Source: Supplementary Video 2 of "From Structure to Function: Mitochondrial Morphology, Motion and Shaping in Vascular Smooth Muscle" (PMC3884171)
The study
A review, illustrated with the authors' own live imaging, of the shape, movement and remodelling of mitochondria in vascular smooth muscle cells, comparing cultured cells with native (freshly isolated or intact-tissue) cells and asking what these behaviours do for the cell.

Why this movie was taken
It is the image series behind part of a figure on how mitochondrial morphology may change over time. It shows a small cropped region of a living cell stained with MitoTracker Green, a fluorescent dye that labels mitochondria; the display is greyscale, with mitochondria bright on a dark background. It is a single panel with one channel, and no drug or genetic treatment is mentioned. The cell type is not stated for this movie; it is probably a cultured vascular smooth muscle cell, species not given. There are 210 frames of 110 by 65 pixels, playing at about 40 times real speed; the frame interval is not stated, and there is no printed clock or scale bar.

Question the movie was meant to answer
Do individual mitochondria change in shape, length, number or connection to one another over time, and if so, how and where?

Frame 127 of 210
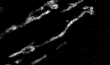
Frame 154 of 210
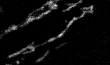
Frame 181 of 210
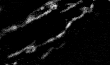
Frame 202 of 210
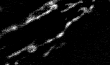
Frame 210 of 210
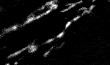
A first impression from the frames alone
Shaft pearls into beads, with the tightest waist at a stretch that was thin from the start. Seen: a fairly uniform tubule becomes plump segments joined by fine necks. The deepest waist forms in the stretch already thin in frames 1-36, fills out only partly, then tightens from about frame 130 without a lasting break. Inference: a pre-existing local feature (an ER wrap, a cytoskeletal clamp, a cristae-poor stretch or a nucleoid-free gap) may fix where an otherwise physical bead-and-neck instability is deepest. Known: in other cells ER contacts can mark constriction sites before division, and pearling can follow calcium entry, osmotic change or tension. Which of these acts here is open.

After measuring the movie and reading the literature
Mitochondrion beads; deepest neck was already dim
In one mitochondrion that slowly turns into a string of beads, the deepest final neck sits at a spot already dim at the start, but another spot was dim too and more often the dimmest, so early dimness did not predict where the deepest neck would form.

The tests that would decide this claim cannot be run here: many tubules, an ER or actin label, and focal stacks. The test that could be run went against it. Across four late necks in one mitochondrion, late positions match early dips no better than random ones (p about 0.5, low power).

What is seen is ordinary but real. An unevenly bright tube becomes a string of beads, and the paper itself calls this the 'sausage string movie'. The final deepest neck is a local minimum of dye in 21 of 21 ten-frame blocks, drifting smoothly by 4 pixels. Its signal is about half that of its shoulders for most of the movie and about a tenth at the end; the sustained drop starts at frame 137. Signal never leaves the neck for long, though membrane continuity is not resolved.

The reader's stronger statement, that the deepest waist formed at the thinnest stretch, is wrong. Before frame 131 a second dip was the deepest in 9 of 13 blocks and the future neck in 4. In frames 131-150 a third neck, weak and intermittent earlier, was deepest. One early dip vanished. So early dimness did not rank the final necks.

I also withdraw two arguments. The neck looked narrow as well as dim, which would exclude a focus dip, but a simulated tube of constant width with a clipped dark level gives nearly the same relation. Beads do get wider at matched brightness; neck narrowing is not shown. And tracking backwards reaches the same early dip from 13 of 42 arbitrary starts, so only the tracker-free count is kept.

The cause is untested. In neurons and cell lines, conserved neck sites are specified by ER contacts, and a review already proposes that local cristae and contacts shift necks. A plain instability in an already uneven tube explains this movie as well. Tip contact precedes the deepening, but path length is unchanged. Light damage is possible, though a light-induced pearl-necklace study did not see it with MitoTracker Green.

The one other movie shows no beading in sampled frames. All five source figures were opened; only Fig. 5 shows this movie. By eye its fission panel g resembles an earlier frame than panel f, so the drawn gap may not have lasted.

Verdict: a known kind of beading, with a persistent dim site at one neck of four; no evidence that it was chosen in advance.

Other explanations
These are not mutually exclusive.
1. Physical bead-and-neck instability in an already uneven tube; the deepest neck falls on one of several dim spots with no special mark (about 0.5, my preferred reading of the position). For: at least four early dips; beads brighten as necks dim. Against: nothing direct.
2. Tension as trigger (about 0.2). For: the lower tip approaches the lower mitochondrion and the gap signal rises from 0 in frames 51-70 to 24-29 in frames 91-120, before deepening. Against: path length stays 55.3-56.3 px; one event.
3. Light damage as trigger (about 0.2). For: light causes reversible pearl necklaces in Drp1-depleted fibroblasts. Against: not seen there with MitoTracker Green (PMC11853634); the neighbour does not bead.
4. Focus: the neck partly out of plane (about 0.12). Against: dim stretches are no broader late than early at matched brightness, and an isolated faint mitochondrion has similar sigma, 0.85-0.89. But clipping could hide a broad skirt, so this is not excluded.
5. Completed fission by frame 210 (about 0.1): residual signal argues against; topology unresolved.

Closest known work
Nearest: PMC5472732 (passages opened): spontaneous, repetitive, reversible beads-on-a-string in neurons, 293T, HeLa and HepG2; constricted and bulged sites spatially conserved; ER contact specifies spots; may precede division. Same: beading and a fixed neck site. Left as new here: one slow event, probably in a smooth muscle cell, with a dim site visible long before beading; no new mechanism.
PMC13627768 (review, passages opened): already says local cristae and contacts could shift preferred neck positions.
PMC11853634 (passages opened): light-induced pearl necklace with intact membranes, ER and filaments near necks; absent with MitoTracker Green.
PMC10998583 (passages opened): tension-driven tail fission; different shape.
PMC12215465 (search abstract only): stable yeast constrictions without ER contact.

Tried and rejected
Narrow-and-dim neck as proof against defocus: withdrawn after a clipping simulation reproduced most of the width-brightness relation. Backward tracking as proof of persistence: withdrawn, since 13 of 42 arbitrary starts converge on the same dip; replaced by tracker-free minima. Forward tracking of weaker dips jumped between minima. Inheritance of the whole neck pattern: not supported, p about 0.5; direct profile correlation peaks at only 0.39, at a -2 px shift. Duplicates and drift: not found. The small nearby dot as a clamp: by eye it sits beside a bead, not at the neck. No scale or frame interval, so distances stay in pixels.

